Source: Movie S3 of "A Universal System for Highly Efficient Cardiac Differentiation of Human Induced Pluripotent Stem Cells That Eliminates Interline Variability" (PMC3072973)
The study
The authors differentiate human embryonic and induced pluripotent stem cells towards cardiomyocytes as human embryoid bodies (hEB, cell aggregates), and test their electrical properties by optical mapping.

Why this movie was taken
It is part of the electrophysiological description of hEB from the H9 embryonic stem cell line. Contracting hEB were dissected, plated on fibronectin-coated glass and stained with the voltage dye di-4-ANEPPS. Blebbistatin was added to stop movement. Imaging was at room temperature, 128×128 pixels, 490 Hz, with filtered and normalised signals. Top: pseudocolour map of the voltage signal; no colour key is given. Bottom: a scrolling trace, presumably transmembrane potential at the white box. The printed clock runs from 265 to 3733 ms, about 10 ms per movie frame. The bars under map and trace have no printed values. Matching figure recordings used 0.5 Hz field stimulation; whether this one was paced, its magnification and any drug are not stated.

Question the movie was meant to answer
How does the voltage signal behave over time and across the hEB?

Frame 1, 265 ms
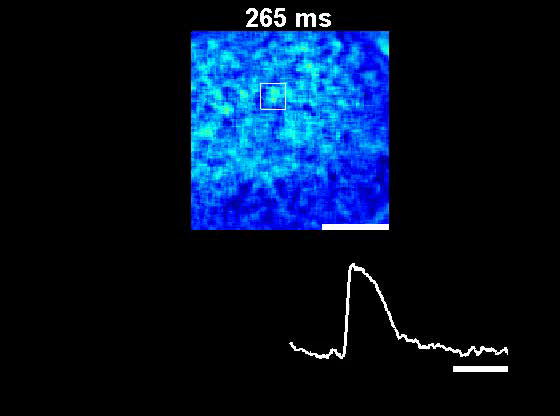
The sheet of stem-cell-derived cardiomyocytes in this hEB is electrically quiet, between action potentials. In cardiac tissue generally, inward Na⁺ and Ca²⁺ currents depolarise each cell, K⁺ currents repolarise it, and gap junctions pass current to neighbours so that excitation spreads. Di-4-ANEPPS in the membranes reports relative voltage, while blebbistatin blocks myosin, uncoupling contraction from excitation so that motion does not distort the signal. The recording asks whether these human cells fire repeatedly, and whether they do so together or in sequence as a propagating wave.

Nearly the whole map is at the low end of the scale, presumably near resting potential. Cells in the upper and left regions, including the boxed site, read slightly higher than those toward the lower and right edges. This could be residual repolarisation, though the patchiness suggests that noise contributes.

The trace shows one action potential: a steep upstroke, a brief rounded plateau, then smooth repolarisation with a slow tail. The present moment is probably the trace's left end, just beneath the map's centre, where voltage is still sinking slightly; if so, that beat is still to come. Either end of the trace would place the boxed cells in diastole. Spontaneous and paced firing cannot yet be distinguished.

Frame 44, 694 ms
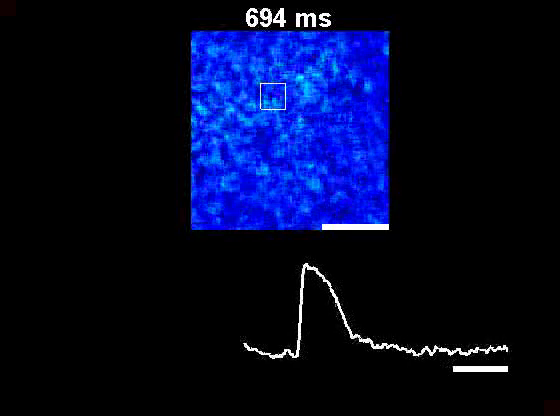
The cardiomyocytes stay in electrical diastole: the higher dye signal across the upper and left hEB fades mostly by about 450 ms and fully by about 560 ms, leaving a low, patchy map with no travelling front. This could be the end of an earlier repolarisation, with cells toward the lower and right edges back at rest sooner. Drift or filtering near the start of the record could look the same, because no earlier upstroke is shown. If it is repolarisation, K⁺ currents probably complete the return and then hold the membrane near rest while Na⁺ and Ca²⁺ channels recover. The remaining speckle looks like noise.

The map's fading matches the decline at the start of the trace, which supports reading the present beneath the map's centre; the left end is simply where the record begins. By the trace's scroll rate, the boxed cells should fire in roughly 70 ms, with an action potential lasting about 500 ms. Their baseline has only a small bump and no sustained ramp, so they are probably not pacemakers but are excited by neighbours or a stimulus.

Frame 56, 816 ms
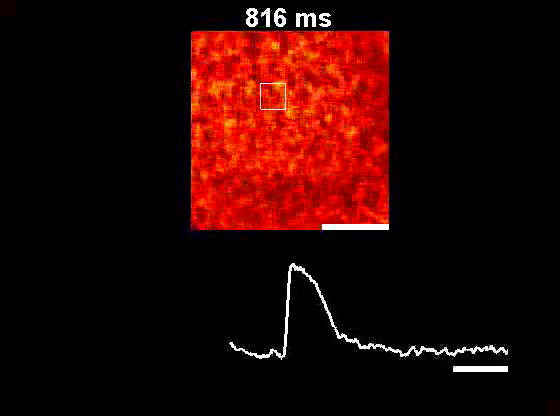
The hEB cardiomyocytes now fire as one coupled sheet: an action potential enters from the lower right corner and sweeps toward the upper left. Voltage there begins to rise near 734 ms and is clearly up by 755 ms. The boxed cells follow from about 765 ms and pass mid-upstroke near 787 ms, and by 816 ms the whole field is depolarised with no unexcited gap. Mid-upstroke arrives about 35 ms later at the far corner. This ordered delay fits gap-junction current bringing each neighbour to threshold, so that its own Na⁺ and Ca²⁺ channels open.

Each region takes some 40–50 ms to rise, so the front is broad. Immature Na⁺ current and room temperature could slow the upstroke, but filtering blurs it too, and optical upstrokes in hearts are generally slowed by averaging across a volume of tissue (PMC6798176).

The boxed cells fire on time and approach their peak as the trace's peak nears the map's centre, confirming that reading. They are followers; the source, pacemaker or electrode, lies at or beyond the lower right.

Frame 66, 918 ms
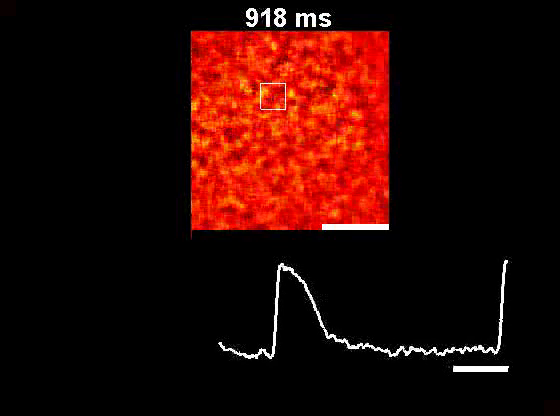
The hEB cardiomyocytes hold their action-potential plateau: about 80 ms after the boxed cells peaked, the whole sheet is still depolarised and no repolarisation front is visible. The boxed trace has dropped only about 5% from its peak. Such a plateau normally reflects L-type Ca²⁺ influx nearly balancing K⁺ efflux, and it also keeps the cells refractory to immediate re-excitation.

The early-activated lower and right regions lead into the plateau and read slightly highest until about 870 ms, then come nearly level with the rest by 918 ms. Their head start can explain the difference only until the upper left finishes its upstroke, near 826 ms. What remains is probably normalisation, since noisier cells reach a lower normalised top, so it need not mean a higher plateau voltage.

A second upstroke has entered the trace. By the scroll rate it follows the first by roughly 2 s, and should reach the boxed cells near 2.85 s. That interval matches 0.5 Hz, making field pacing more likely, although a spontaneous rhythm of that rate remains possible.

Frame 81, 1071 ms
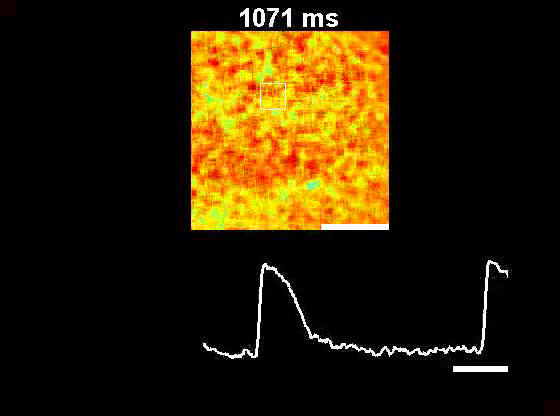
The hEB cardiomyocytes leave the plateau and begin repolarising across the whole sheet. Voltage sags only slightly until about 970 ms, then falls faster, and by 1071 ms the boxed cells have lost roughly a quarter of their action-potential amplitude and sit at the shoulder where the trace steepens. Most likely, L-type Ca²⁺ channels are inactivating while delayed-rectifier K⁺ channels open, so outward current increasingly wins; the dye cannot identify the currents.

Unlike the upstroke, this decline has no sharp front. Cells along the lower edge, especially toward the lower left, lead modestly from about 1000–1020 ms, but the right edge shows no comparable lead. Recovery is thus not a simple replay of activation order. Gap-junction current probably evens out recovery times, although local differences in action-potential duration could also reshape the pattern.

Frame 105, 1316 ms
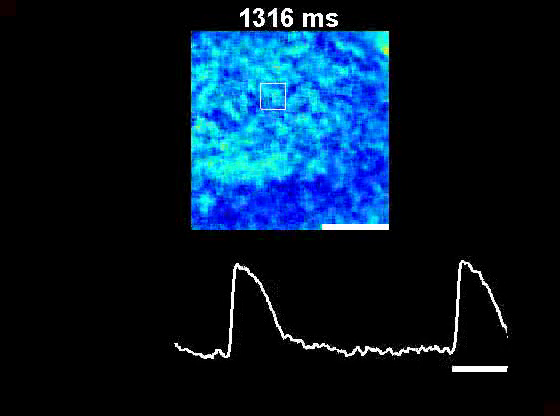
The hEB cardiomyocytes pass through their fast repolarisation and enter the slow tail. The boxed cells fall steeply from 1071 ms until about 1270 ms, then the decline slows sharply with nearly a fifth of the amplitude left, about 500 ms after their upstroke, as predicted. Delayed-rectifier K⁺ current probably drives the fast fall. A weak inward-rectifier K⁺ current, common in immature cardiomyocytes, could explain the slow tail, which the dye cannot test.

Recovery is regional: the lower band leads by roughly 30–50 ms, the right side follows by 1234 ms, and cells in the left-centre lag. A small group in the extreme upper right corner is slowest, reaching half-repolarisation about 60 ms after the rest of the right side. The boundary between the lower band and its slower neighbours stays in place instead of travelling, and the lead seems long for such a short conduction distance. Locally shorter action potentials, or weaker coupling across that border, therefore probably add to activation order; regions with different action-potential durations have been mapped within paced clusters of other human stem-cell-derived cardiomyocytes (PMC4700458). The opening map showed a similar pattern, suggesting a stable property of the tissue or of its dye signal, so uneven normalisation or slight movement escaping blebbistatin could also contribute.

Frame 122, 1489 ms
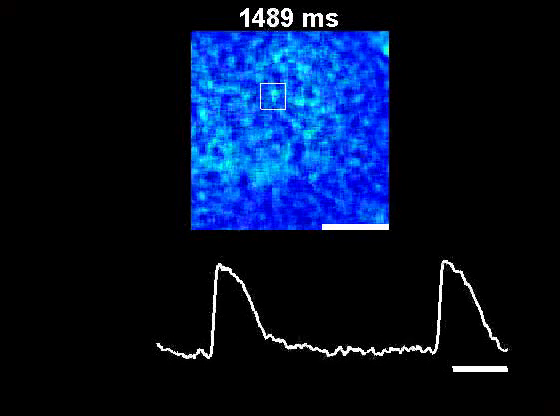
The hEB cardiomyocytes complete their slow tail and return almost to electrical diastole. The boxed cells go from nearly a fifth to about a tenth of their action-potential amplitude in 170 ms, several times slower than the preceding fall. Cells in the lower band were already near rest and barely change, while the left and central cells catch up. Their border therefore fades in place without moving, as expected if local repolarisation differs rather than a recovery wave crossing the sheet. Probably little net outward current remains this close to rest, while Na⁺ and Ca²⁺ channels recover; the map cannot show that recovery.

The trace now contains most of the next action potential, with similar height and duration, so this response appears repeatable. With beats about 2 s apart, the opening decline would fall some 1.5 s after a previous upstroke, when this beat's trace is flat. Baseline drift, filtering or an irregular earlier beat therefore explains that decline better than a normal repolarisation tail.

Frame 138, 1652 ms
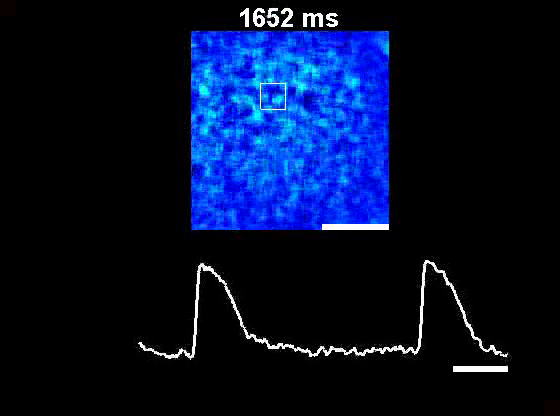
The hEB cardiomyocytes settle into electrical diastole, with no new activation anywhere in the sheet. The left and lower-central cells that were still slightly depolarised fade, reaching rest by about 1640 ms, so the border with the lower band disappears in place, as expected when the slower-repolarising region simply catches up. Only a faint excess persists in the upper centre, while most of the right edge stays low. The changing speckle elsewhere is probably noise.

The boxed cells barely move, remaining within roughly a tenth of the action-potential amplitude of rest. Inward and outward currents are probably nearly balanced, while Na⁺ and Ca²⁺ channels recover and Ca²⁺ is cleared from the cytosol; none of this is visible here.

The next beat's tail, now entering the trace, falls lower than this one's did at the same delay after its upstroke. The slow tail is therefore less repeatable than the upstroke and plateau, and drift or filtering may shape it, weakening the inward-rectifier explanation.

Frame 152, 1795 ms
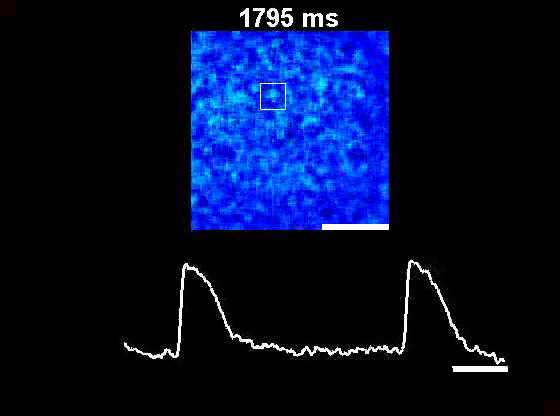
The hEB cardiomyocytes remain in electrical diastole, roughly a second after their upstroke, and no region activates. The boxed cells sink by only a few per cent of the action-potential amplitude as the slow tail flattens into baseline. Patches on the left flicker without spreading to neighbours, which fits noise rather than local firing, and the right edge stays slightly low. Inward and outward currents are therefore probably close to balance across the sheet.

The trace ahead stays almost flat until the next upstroke, still expected near 2.85 s. Without a clear diastolic ramp, the boxed cells again look like followers, although filtering could hide a shallow one.

The end of the record has now come into view, and its final baseline is the lowest yet, which supports drift. Only two action potentials were captured, so the single interval of about 2 s fits 0.5 Hz pacing but cannot show whether the rhythm is regular, and my earlier lean toward pacing rests on that alone.

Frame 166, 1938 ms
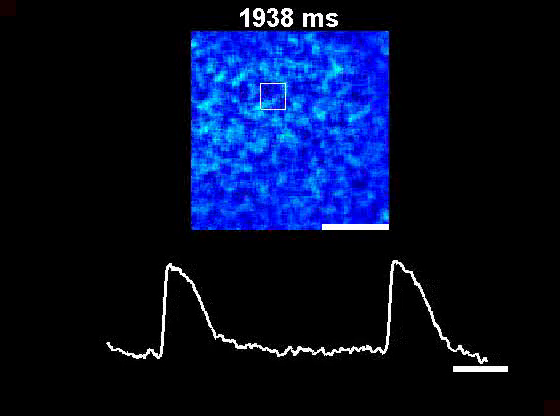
The hEB cardiomyocytes stay in electrical diastole, now about 1.15 s after the boxed cells fired, and no region activates. The boxed baseline wavers by only a few per cent of the action-potential amplitude, without a sustained rise. Most Na⁺ and L-type Ca²⁺ channels have probably recovered by now, so the sheet is likely excitable and simply waiting for a trigger. The recording cannot test this without an early stimulus.

A small spot at the extreme lower right, where the last wave entered, reads slightly higher at the end of the interval. It is no stronger than the speckle elsewhere and does not spread, so it is not evidence of a pacemaker depolarising.

With the complete trace in view, its length against the clock puts the unlabelled trace bar at about 500 ms and the beat interval at about 2.05 s. The boxed cells should therefore fire near 2.84 s, after a quiet period about three times as long as the action potential.

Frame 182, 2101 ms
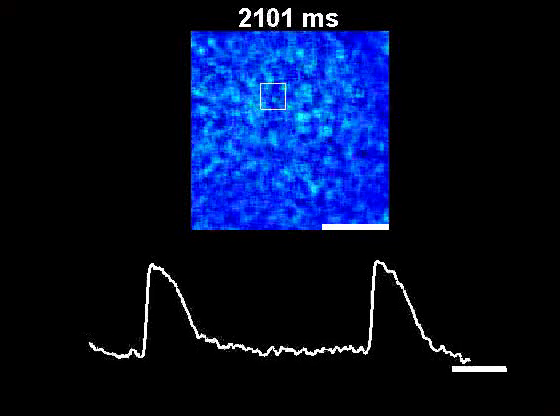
The hEB cardiomyocytes remain in electrical diastole, about 1.3 s after the boxed cells fired, and no region activates. The boxed baseline stays flat within its few-per-cent waver. No delayed afterdepolarisation appears, so any spontaneous Ca²⁺ release from internal stores, which can drive inward Na⁺/Ca²⁺-exchange current in cardiomyocytes, is not large or synchronous enough to depolarise the sheet detectably. Calcium itself is not measured here.

The small spot at the lower right fades and reappears without spreading, which strengthens its reading as noise. The right edge, especially its upper part, still reads slightly lower than the centre and left, long after repolarisation. Well-coupled resting cells should have nearly equal voltages, so this offset is more likely uneven dye signal or normalisation than a real difference in resting potential.

The sheet thus probably still awaits its trigger, with the boxed upstroke due in roughly 0.75 s.

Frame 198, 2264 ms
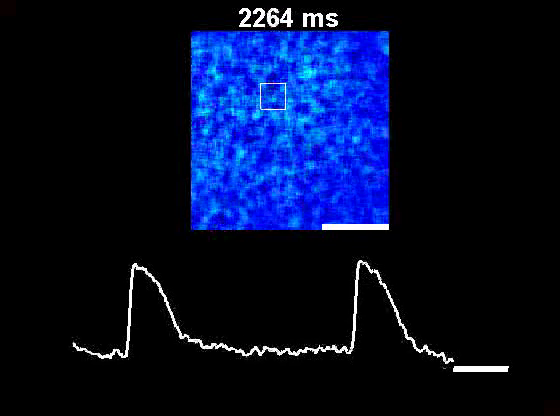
The hEB cardiomyocytes stay in electrical diastole, now almost 1.5 s after the boxed cells fired, and still nothing activates. The boxed baseline varies by only a few per cent of the action-potential amplitude, and patches elsewhere come and go without spreading. The small lower-right spot has gone, so the wave's entry region shows no detectable build-up of voltage, and the right edge keeps its slight offset.

Many stem-cell-derived cardiomyocytes depolarise slowly between beats, because weak inward-rectifier K⁺ current lets pacemaker and other inward currents pull the membrane toward threshold. No such ramp appears here. These cells may have enough K⁺ current, helped by gap-junction coupling, to hold a stable rest, but filtering could remove a slow ramp and the normalised dye signal gives no absolute resting voltage. Flat diastole fits an outside trigger, yet cannot exclude a pacemaker beyond the field. The next boxed upstroke should come in roughly 0.6 s.

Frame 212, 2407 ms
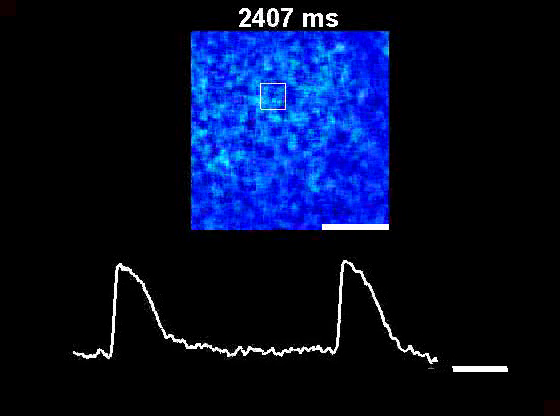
The hEB cardiomyocytes remain in electrical diastole, about 1.6 s after the boxed cells fired, and no region activates. Patches beside the box and at the left edge brighten briefly, but they change within tens of milliseconds and recruit no neighbours. Gap junctions would normally smooth small voltage differences between resting cells, so such fine, rapidly changing speckle is probably dye-signal noise rather than independent firing. The boxed baseline still wavers by only a few per cent of the action-potential amplitude, and the lower-right entry region stays low.

Probably, resting K⁺ current and coupling to neighbours keep the cells below threshold until enough current arrives from the trigger. The boxed upstroke is now about 0.44 s away. If the next wave repeats the last route, the lower-right corner should depolarise first, near 2.8 s. A repeat would point to a stable activation site, but could not by itself separate a pacemaker from an electrode.

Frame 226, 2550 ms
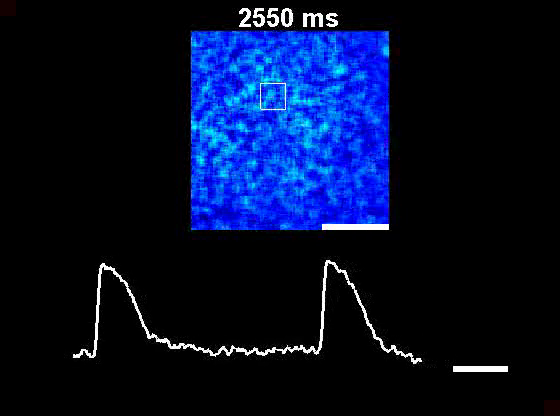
The hEB cardiomyocytes stay in electrical diastole, now nearly 1.8 s after the boxed cells fired, and no region activates. The central and left parts of the map look a little brighter at the end of the interval, but the change is no larger than the frame-to-frame speckle and forms no front. The boxed baseline stays flat within its few-per-cent waver, so it gives no sign that the sheet is drifting toward threshold.

This long rest probably lets Na⁺ and L-type Ca²⁺ channels recover and delayed-rectifier K⁺ channels close. In cardiac tissue, such recovery helps successive action potentials keep the same size and duration, which fits the similar height and fast repolarisation of the next beat in the trace. That upstroke leaves the flat baseline abruptly, as expected for cells driven by neighbours or a stimulus. It should reach the boxed cells in roughly 0.29 s.

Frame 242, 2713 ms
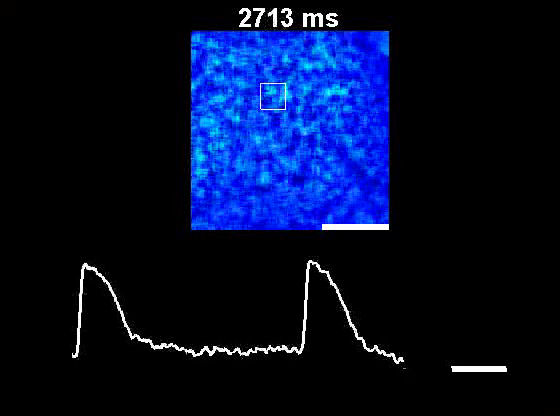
The hEB cardiomyocytes remain in electrical diastole, about 1.9 s after the boxed cells fired, with the next wave not yet in the field. Bright patches around the box, the upper centre and the left edge reshuffle within tens of milliseconds and recruit no neighbours. The boxed trace, presumably averaged over many pixels, wavers by only a few per cent of the action-potential amplitude, as expected if the speckle is largely independent noise rather than real voltage differences between coupled cells.

The lower-right corner, where the last wave entered, is still low only about 120 ms before the boxed upstroke is due, near 2.84 s. Any slow depolarisation leading to this beat is therefore undetectable in the imaged cells. Probably they sit at rest until a trigger from outside the field, or a stimulus, brings them abruptly to threshold. If the earlier 40 ms lead repeats, that corner should begin rising near 2.8 s.

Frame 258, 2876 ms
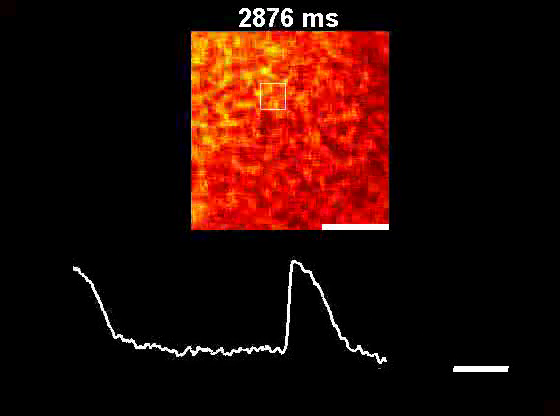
The hEB cardiomyocytes fire their second action potential, and it takes the same route as the first. The sheet is still at rest at 2795 ms. By 2825 ms cells in the lower right corner are in mid-upstroke, and by 2846 ms they are near peak while the boxed cells are only about a fifth of the way up and the upper left is beginning to rise. The boxed cells pass mid-upstroke near 2860 ms and the upper left about 5 ms later. By 2876 ms the whole field is depolarised and the boxed cells have made about four fifths of their rise. The left edge and upper left read slightly lower, so they are probably just finishing their upstroke.

Every region in view joins in, in order of distance from the entry corner, as expected if current through gap junctions recruits each neighbour in turn. The interval is about 2.07 s, close to the prediction. A repeated entry corner and direction point to a stable trigger at or beyond the lower right and reliable coupling, but an electrode and a pacemaker would look alike here. Conduction speed cannot be calculated without the bar's value.

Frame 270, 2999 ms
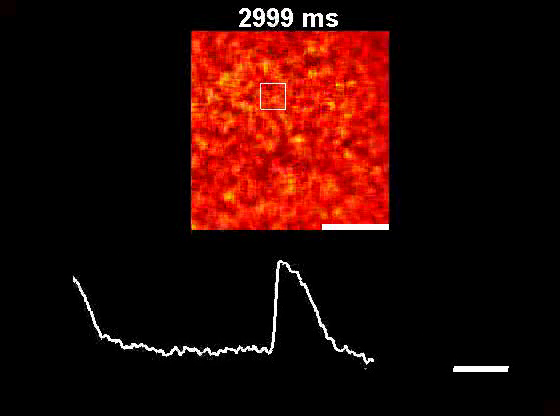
The hEB cardiomyocytes finish their second activation together and settle into the plateau. The upper-left cells, last to be reached, catch up by 2897 ms, and the whole sheet stays near peak until about 2940 ms. Voltage then eases down across the field without a repolarisation front. By 2999 ms, some 70 ms after their peak, the boxed cells have lost a little under a tenth of their action-potential amplitude, much as in the first beat. L-type Ca²⁺ influx probably still nearly balances K⁺ efflux, leaving the cells refractory.

The right edge again reads slightly high on the plateau, although it read low in diastole. That fits uneven normalisation better than a fixed voltage difference: where the dye signal is cleaner, the normalised trace reaches closer to both ends of the scale. The trace predicts faster repolarisation from roughly 3.1 s.

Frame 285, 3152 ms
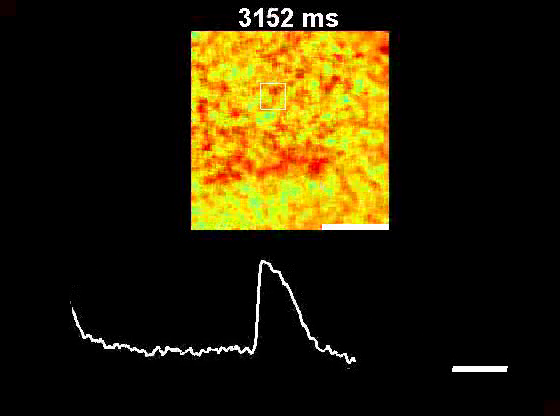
The hEB cardiomyocytes leave their second plateau and begin fast repolarisation, as the trace predicted. The boxed cells fall slowly until about 3.07 s, then faster, and by 3152 ms have lost roughly a third of their action-potential amplitude. Probably, inactivating L-type Ca²⁺ channels and opening delayed-rectifier K⁺ channels again tip the balance outward.

The lower band again leads: it begins to fall by about 3050 ms and is clearly ahead by 3070–3101 ms, while a strip just above it stays most depolarised. Their border hardly moves, so no recovery wave sweeps the sheet in activation order. Its recurrence at a similar delay makes a stable local difference in action-potential duration more likely. Strong gap-junction coupling would blur such a contrast, so coupling across the border may be weaker.

I earlier allowed that uneven normalisation might contribute, but the two regions matched on the plateau and separate only during repolarisation, so a fixed offset is unlikely.

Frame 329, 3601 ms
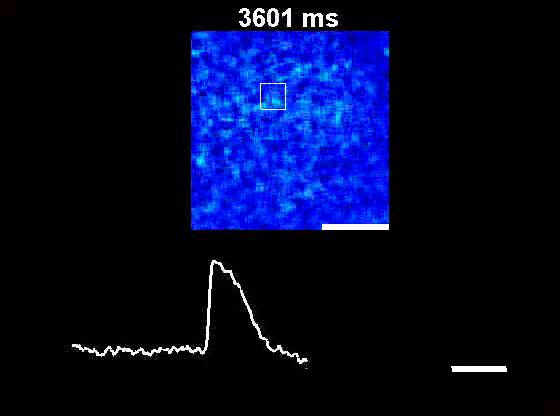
The hEB cardiomyocytes complete their second repolarisation and return to electrical diastole. The boxed cells fall fast until about 3.35 s, roughly 500 ms after their upstroke as in the first beat, then more slowly. The lower band again empties first and is nearly at rest by 3305 ms, while the strip above it fades last, by about 3529 ms. Their border fades in place, and a tiny spot at the upper right edge is again slow. Recovery order therefore repeats and differs from activation order, as expected from stable local differences in action-potential duration, probably from uneven K⁺ or Ca²⁺ current between cell groups. Residual movement or other slow dye-signal changes locked to the beat could repeat too.

The tail does not repeat. About 740 ms after the upstroke, the boxed cells read slightly below their previous baseline, whereas after the first beat they still held about a tenth of the amplitude. By 3601 ms the slow strip has also sunk below its earlier resting level, so its signal overshoots recovery instead of stopping at rest. An afterhyperpolarisation is possible, but drift or filtering near the record's end is likelier.

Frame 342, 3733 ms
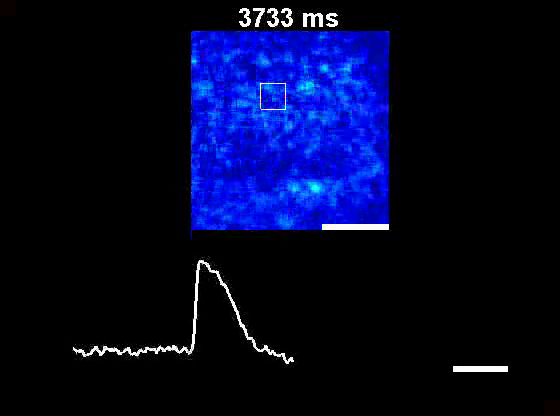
The hEB cardiomyocytes end the recording in electrical diastole, about 0.9 s after their second upstroke, with no new wave. The boxed cells sink to roughly a tenth of the action-potential amplitude below their earlier baseline, and the map inside the box darkens too. True hyperpolarisation is possible, but drift or filtering at the record's end remains likelier.

A small patch in the lower right-centre, between the box and the wave's entry corner, brightens gradually from about 3621 ms and persists, longer than the usual speckle. It recruits no neighbours and lies in the part of the lower band that repolarised first, while the slow strip above falls well below rest. The map has thus become nearly the reverse of the recovery pattern. Repolarising cells should simply meet at rest, so a slow regional change in the dye signal, from drift, filtering or residual movement, probably produces this reversal; local depolarisation cannot be ruled out. It may also exaggerate the earlier recovery differences.

Over two beats, the sheet fires as one coupled tissue: excitation enters from the lower right and crosses in tens of milliseconds, while recovery follows a different, repeatable regional pattern. The next beat would fall near 4.9 s, so neither regularity nor pacing can be settled.

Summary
The cardiomyocytes of this hEB behave as one coupled, excitable tissue. Probably, Na⁺ and Ca²⁺ currents produce each upstroke, L-type Ca²⁺ influx holds the plateau, K⁺ currents restore rest, and gap junctions carry excitation between cells. The dye shows only relative voltage, not the currents. The signal starts slightly high over the upper and left regions and settles by about 560 ms. The first action potential enters at the lower right near 734 ms, reaches mid-upstroke in the boxed cells near 787 ms, and fills the field by 816 ms. The plateau lasts until about 1 s, fast repolarisation ends near 1270 ms, and a slow tail follows. The sheet then rests, without a detectable ramp, until at least 2795 ms. The second wave takes the same route: lower right by 2825 ms, boxed cells at mid-upstroke near 2860 ms, whole field by 2876 ms. Fast repolarisation ends near 3.35 s, and the sheet fires no further wave before 3733 ms.

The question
The voltage signal rises as a broad wave crossing the hEB, with about 35 ms between mid-upstrokes at opposite corners, recruiting every region in view. It stays high for a plateau, falls within about 500 ms, and repeats after about 2.07 s. The movie answers the question clearly for shared, directional firing, shown at 734–816 and 2825–2876 ms, and for a repeatable regional pattern in the recovering signal, shown at 1020–1316 and 3050–3529 ms. It answers only partly overall. Two beats give one interval, so this movie cannot show regularity. A companion calcium recording of an H9 hEB (Movie S4) shows three transients about 2.08 s apart, also starting toward the lower right. Such similar intervals in two recordings favour pacing near 0.5 Hz, but cannot exclude a regular pacemaker outside the field. Conduction speed and absolute voltages cannot be obtained.

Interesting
1. The lower band repolarises before the strip above it in both beats, across a stationary border (1316 ms), although excitation enters at the lower right. Locally shorter action potentials and weaker coupling could explain this; distinct regions of action-potential duration occur in other human embryonic stem-cell-derived clusters under pacing (PMC4700458). I am fairly confident of the pattern, less of the cause. Pacing from the opposite side, then staining for connexin 43 and chamber-specific myosins, would test it.

2. The same regional pattern is present at 265 ms, before any recorded beat, and appears nearly reversed by 3733 ms. Repolarisation should end at a common rest, so the reversal suggests that drift, filtering or residual movement adds a slow regional signal, perhaps enlarging the recovery differences. An earlier beat roughly 1.1 s before the first recorded upstroke could explain the start, but not the end, and would require an irregular rhythm. Confidence is moderate for an added signal and low for an extra beat. Longer, unfiltered ratiometric recordings with a stimulus marker would test it.

3. The boxed cells show no clear diastolic ramp, suggesting driven followers with a stable rest. Confidence is moderate, since filtering may hide a shallow ramp. Microelectrode recordings with and without pacing, plus block of pacemaker or inward-rectifier current, would test it.

